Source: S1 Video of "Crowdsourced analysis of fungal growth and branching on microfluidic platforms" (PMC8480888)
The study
Several laboratories grew different filamentous fungi in identical microfluidic devices, containing straight channels and three maze designs (honeycomb, square, boomerang), and filmed them on identical small automated microscopes to compare hyphal growth speed, branching and navigation.

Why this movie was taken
It shows the wild-type basidiomycete Trametes versicolor, collected from a tree stump, in the honeycomb maze, whose hexagonal channels require turns of 45°. Hyphal fragments in YM medium were loaded into the centre of the device and incubated for 16-20 h at 30°C before recording. Images are greyscale with no fluorescent marker described. Single view, 24 frames, one every 15 min according to the methods; the printed clock runs from 00:00 to 05:46, which fits hours:minutes. The caption sets time zero at the frame where the hypha enters the maze. No scale bar in the frames; the paper gives 10 µm as the width of the device's straight channels.

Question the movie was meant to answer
How do the hyphae travel through the honeycomb maze, which channels do they occupy, and how much do they branch?

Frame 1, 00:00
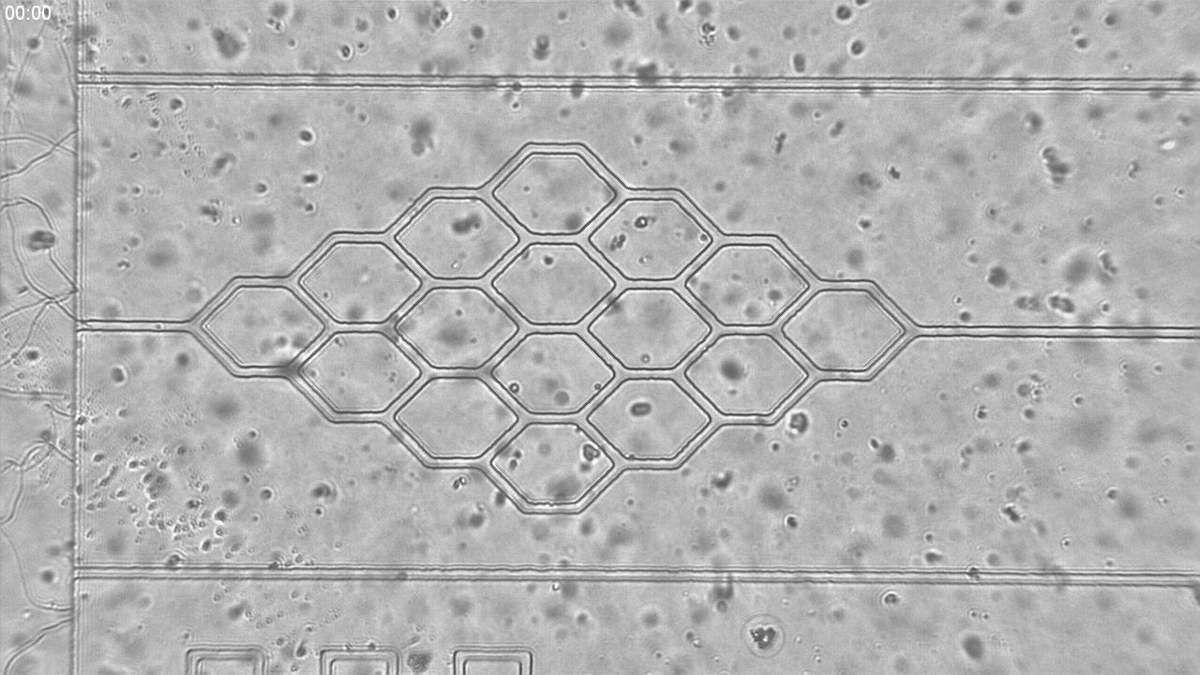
Trametes versicolor is a wood-decaying basidiomycete that explores its surroundings with hyphae, walled tubes that lengthen only at their tips. In filamentous fungi generally, microtubule and actin motors carry vesicles of membrane and wall-building enzymes to a cluster behind the apex, the Spitzenkörper. Turgor stretches the soft new wall there, while the older wall behind stiffens. Branching sets up a new tip, usually behind the apex, so the colony can fill space as well as extend. In wood, such tips have to thread through narrow cell lumens and pits, and the device mimics this confinement: each wall forces a tip to turn, and each junction offers a choice of path or a chance to branch and take both.

At time zero the mycelium is established in the loading chamber, where its thin hyphae curve and cross freely after the overnight incubation. One hypha has reached the mouth of the entry channel, and its tip appears to lie just inside, along the channel wall; it is clearly narrower than the channel. I see no hypha farther along or in the hexagons, so the maze is uncolonised, and later occupancy can be traced to hyphae coming through this entrance. Whether the tip will hold its heading after being deflected is still open.

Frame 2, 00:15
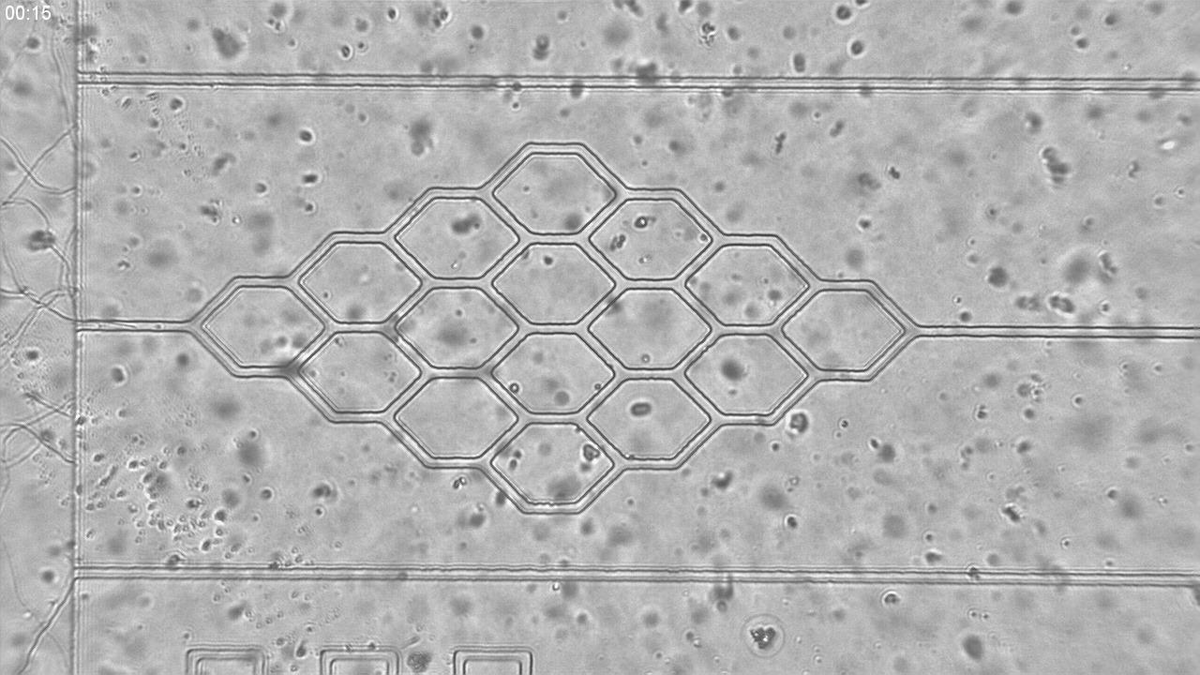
The leading hypha is extending by tip growth down the entry channel. Its apex has moved from just inside the mouth to about halfway to the first fork, adding roughly four to five channel widths in 15 min. If this channel is also 10 µm wide, that is about 3 µm/min, so confinement has not stopped the supply of wall material to the apex. The hypha leaves the upper wall and slants across the channel toward the lower one, which fits a tip keeping an oblique heading rather than clinging to a wall. Its next contact should test whether it slides along or turns.

I see no clear branch in the channel, and the hexagons remain empty. In the chamber, more hyphae have reached the boundary wall, and some now lie along it. They are probably tips deflected by the barrier, so entry may depend on a tip happening to meet an opening, though these frames cannot exclude directed growth.

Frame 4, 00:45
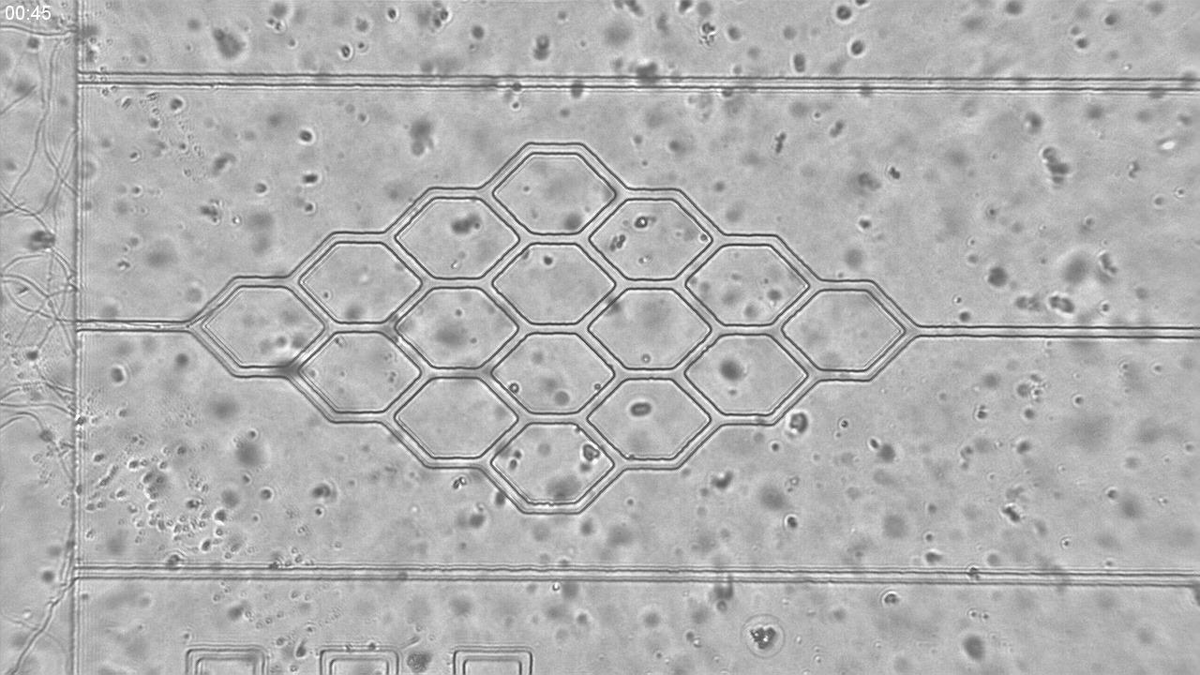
The leading hypha has grown through the rest of the entry channel to the first fork, and its tip now appears to have turned into the upper arm, where a faint extra line lies inside the channel. That is roughly eight or nine channel widths in 30 min, near 3 µm/min on the same 10 µm assumption. The advance is close to the earlier pace, so wall contact and the turn have caused no obvious stall.

The hypha was slanting toward the lower wall, yet it seems to take the upper arm. Its oblique heading therefore did not simply carry it into the nearer path; contact with the lower wall or the fork's dividing corner probably redirected the apex. I see no second tip in the lower arm, so this looks like a turn without branching, although the faint contrast leaves that provisional.

In the chamber, more hyphae now press against or run along the boundary wall, but I cannot make out a second one following the leader into the maze.

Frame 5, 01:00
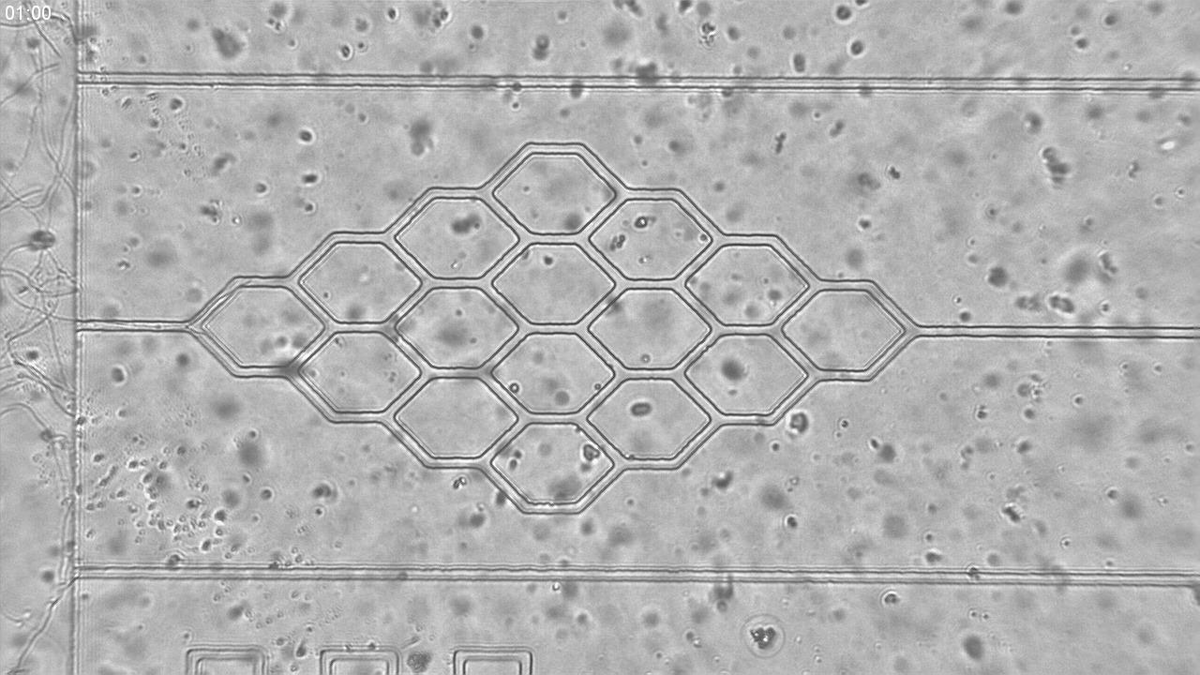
The leading hypha is still extending by tip growth and has climbed the upper arm of the first hexagon. Its tip now lies just past the next bend, in the hexagon's top segment. It has gained between four and five channel widths in 15 min, about 3 µm/min on the 10 µm assumption, so the bend has caused no measurable slowing.

The hypha crosses the arm toward its inner wall, then passes the inner corner at a slant toward the outer wall of the top segment. The apex therefore seems to cut the bend and partly keep its heading, rather than hug one wall.

At the first fork, a second tip has emerged into the lower arm, reaching about three channel widths from the split. It was absent 15 min ago and I can follow no separate second strand along the entry channel, so it is probably a branch formed shortly behind the advancing apex. That lets the fungus take both paths. In Neurospora, a hypha passing a side opening likewise grows on while a daughter hypha gradually branches into it (PMC6613077).

Elsewhere, another hypha has found the straight channel below the maze and its tip is just inside. In the chamber, more hyphae cross and curl near the boundary wall.

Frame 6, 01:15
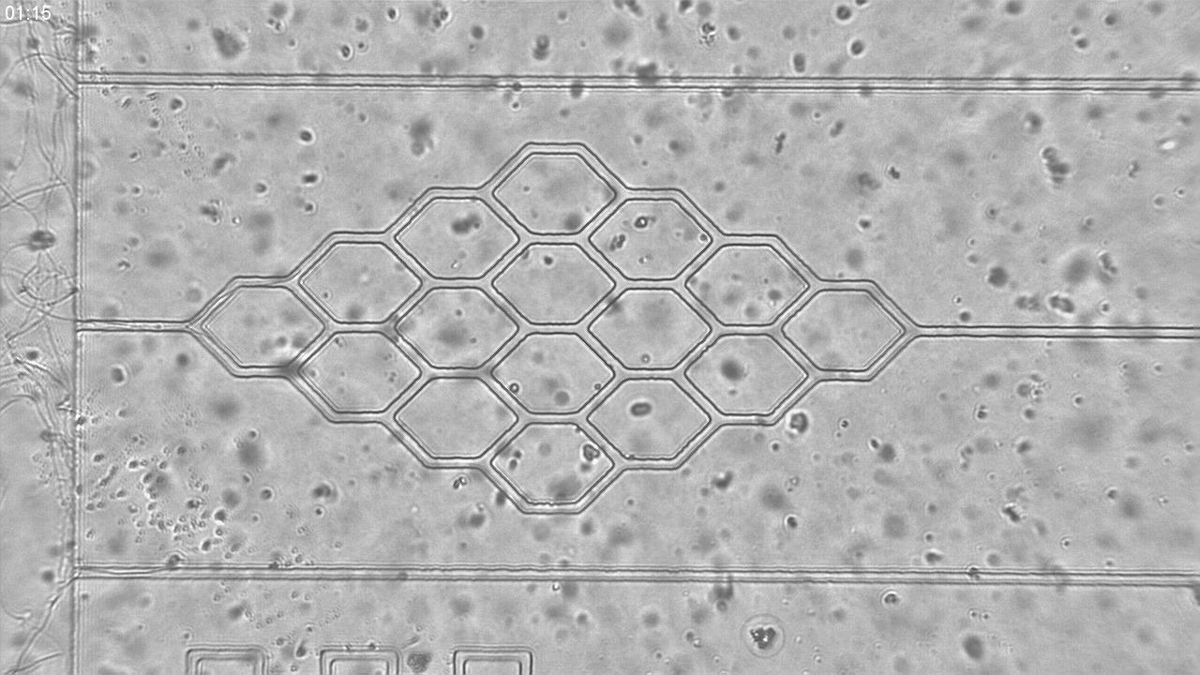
The leading hypha has already made its second choice: it has crossed the first hexagon's top segment and its tip now lies just inside the upward arm beyond the junction. It gained roughly six channel widths in 15 min, about 4 µm/min on the 10 µm assumption, so wall-building supply has kept pace through the bend. It slanted from the outer wall toward the inner one along the segment, a course that leaned toward the downward arm, so its local slant did not decide the turn. It has instead resumed the upward heading of its first arm.

At the first fork, the young branch has lengthened by about two channel widths along the lower arm, roughly 1.4 µm/min, which confirms a growing second tip. It is slower than the leader, as expected of a new tip still building up its own supply of wall-building vesicles, although contact with the outer wall could also hold it back.

In the straight channel below, the other hypha has advanced about seven channel widths, faster than either maze tip. In the chamber, hyphae continue to accumulate along the boundary wall.

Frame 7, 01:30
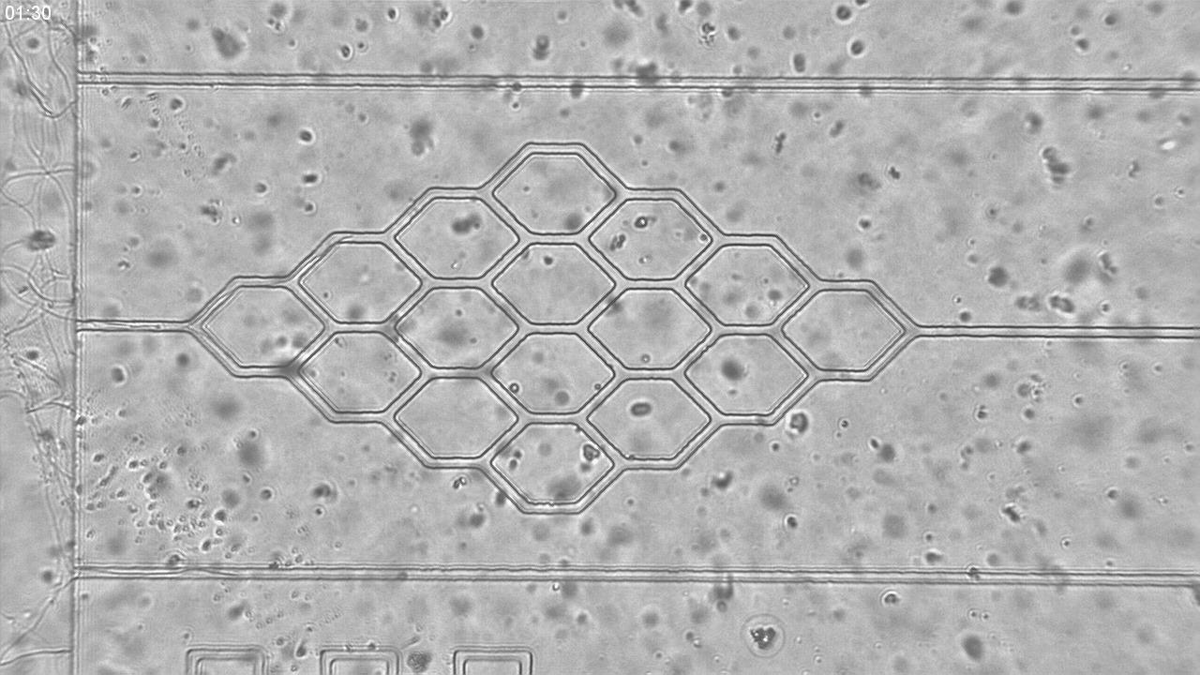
The leading hypha has climbed the upward arm beyond the second junction, and its tip now lies just past the bend in the next hexagon's top segment. That is between six and seven channel widths in 15 min, or about 4.5 µm/min on the 10 µm assumption. It is moderately faster than in the first hour. More of the hypha behind may now be feeding the apex: in Trichoderma, the cells behind the tip cell support rapid extension (PMC12069525).

The hypha again cuts close to the inner corner and has kept the slant of its first arm. This fits the directional memory described in Neurospora, where the Spitzenkörper preserves a tip's heading through deflection (PMC6613077), but so few choices cannot rule out chance.

I see no second tip in the downward arm at the second junction. The branch in the first fork's lower arm is still creeping forward, by about one channel width, and now presses toward the outer wall near the bend. In the straight channel below, the other hypha advances a further six or seven channel widths.

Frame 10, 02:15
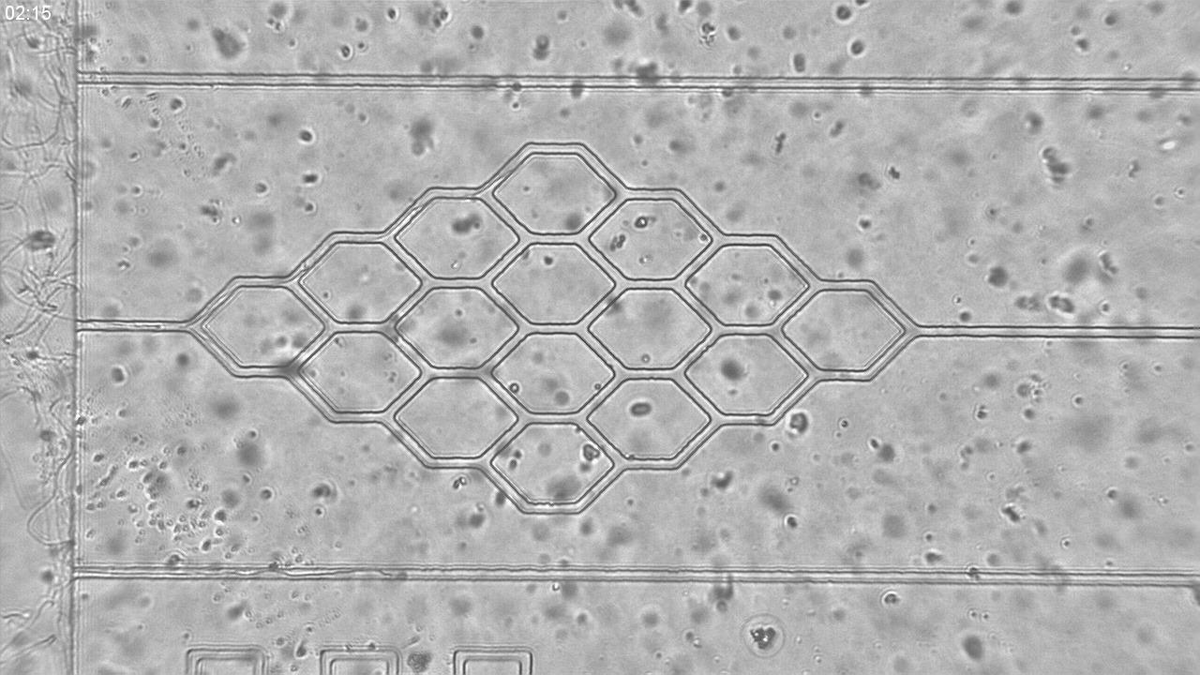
The leading hypha has taken the upward arm at the third and fourth junctions too, and its tip is near the bend into the top hexagon, so it is following the maze's upper outer edge. That is about 20 channel widths in 45 min, or 4-5 µm/min on the 10 µm assumption. The rise in speed has therefore been sustained, which fits increased feeding from the lengthening hypha behind.

Since the first fork it has resumed the same heading at three equal forks in a row. This strengthens the directional-memory reading, but unbiased choices would match this way one time in eight. I see no branch in the passed downward arms beyond the first fork.

The branch in the first fork's lower arm has stopped. It bowed toward the outer wall, reached the bend by 01:45 and has not lengthened since, so its tip is probably held against the wall there. A compact swelling has appeared on the leader's older wall just past the second junction; it may be a clamp connection at a septum or a lateral bud.

In the straight channel below the maze, the hypha has extended about 16 channel widths since 01:30, between 3 and 4 µm/min. In the chamber, short and crossing hyphae have multiplied near the boundary, through branching or growth from other focal planes.

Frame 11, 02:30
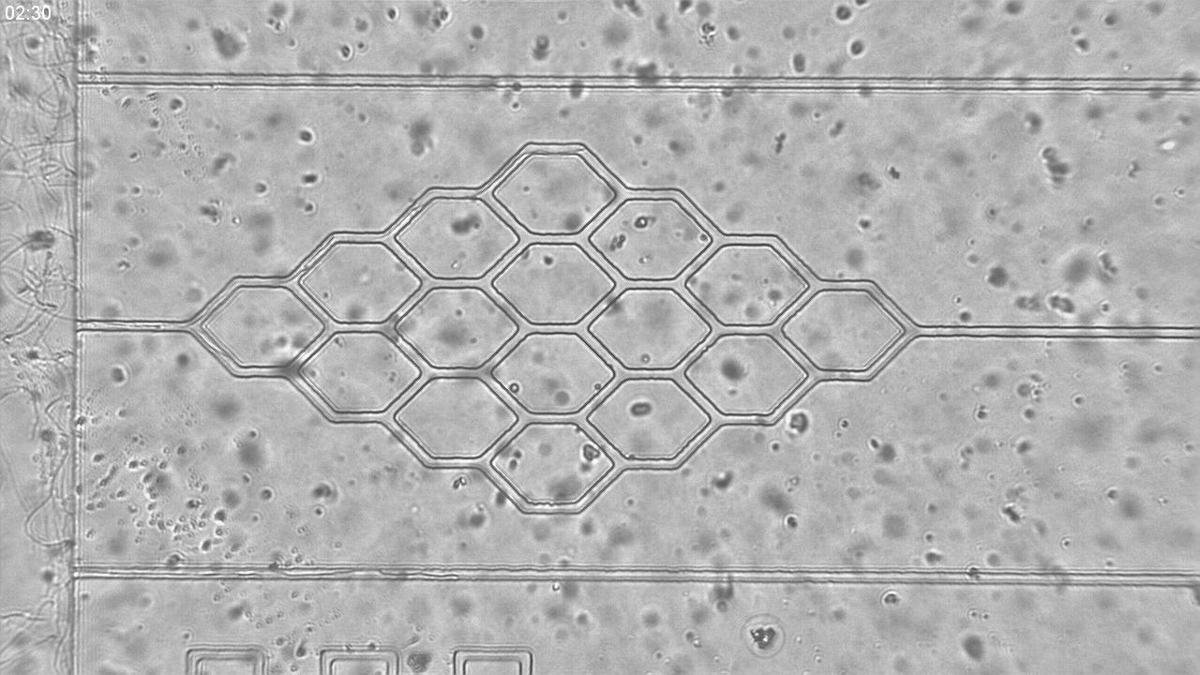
The leader has reached the top of the maze. Its tip has rounded the bend and grown along most of the top hexagon's upper segment, about seven channel widths in 15 min, or 5 µm/min on the 10 µm assumption. It is now growing parallel to the segment's walls, and the bend has not slowed it.

The stalled branch in the first fork's lower arm has changed course without clearly lengthening. It was bowed along the outer wall with its tip pinned at the bend; it now runs straighter, slanting across the arm toward the inner wall. The tip has probably slipped off the outer wall or been reoriented by it, and the flexible tube behind has swung with it. Free of that contact, it now points around the inner corner, the way the leader passed its own bends. The pause of about 45 min is therefore better explained by where the tip was caught than by a lack of wall-building vesicles alone, though the movie shows neither.

In the straight channel below, the hypha continues for about another seven channel widths. Its older part also shifts between the walls, but only one advancing tip can be followed there.

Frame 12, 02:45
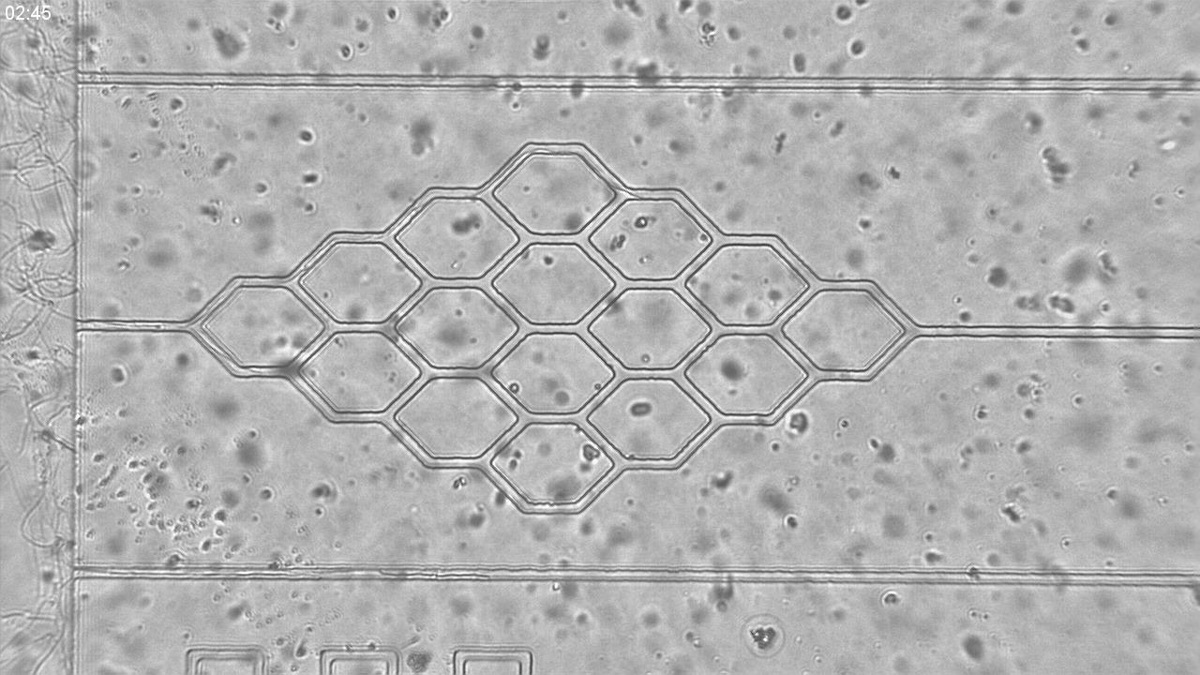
The second hypha is growing again by tip extension along the lower route. It has cleared the bend in the first fork's lower arm and its tip lies in the first hexagon's bottom segment, heading for the next junction. The gain is between three and four channel widths in 15 min, or 2-3 µm/min on the 10 µm assumption, about half the leader's pace. It passes close to the inner corner, as the leader did, so this may be how a thin, stiffening tube negotiates a shallow bend, and its earlier stall came when it was pressed to the outer side instead.

Its restart shows that the branch kept its growth machinery while halted, and the fungus now advances on two routes at once.

The leader has rounded the top hexagon and descended its far side, and its tip has just entered the next segment outward. That is between seven and eight channel widths in 15 min, about 5 µm/min, so a new active tip behind has not visibly slowed the older one. Having crossed the top, it has had to reverse its vertical heading, which the channel imposed. In the chamber, curved and looping hyphae have become more numerous against the boundary, probably through continued growth and deflection.

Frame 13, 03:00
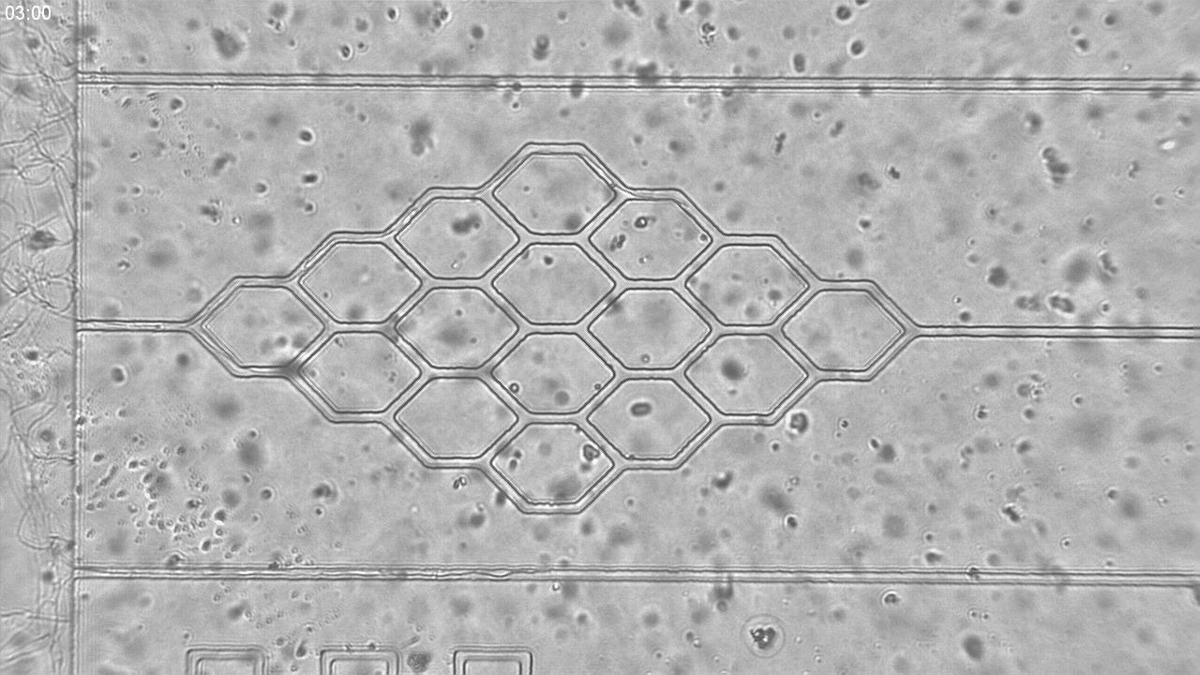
Both maze tips are advancing, though both more slowly in this interval. The second hypha has gained only about two channel widths along the first hexagon's bottom segment, near 1.5 µm/min on the 10 µm assumption, and has arrived at the out-of-focus dark patch that covers the next junction. It may be slowing as it meets the dividing corner, or its foremost part may be concealed. I see no line in either arm beyond.

The leader is now on the converging side. Its tip has crossed the outer segment beyond the top hexagon and started down the next outer arm, about five channel widths in 15 min, or 3.5 µm/min. It continued outward at the junction rather than doubling back into the interior; that alternative would have required a sharp reversal.

A new hypha has also entered the straight channel above the maze, reaching about four channel widths inside, so all three openings in view are now occupied. The hypha in the lower straight channel keeps extending. In the chamber, hyphae near the wall have changed course and some are displaced sideways; tips pushing on the barrier may be bending the flexible hyphae behind them, though medium flow could also shift them.

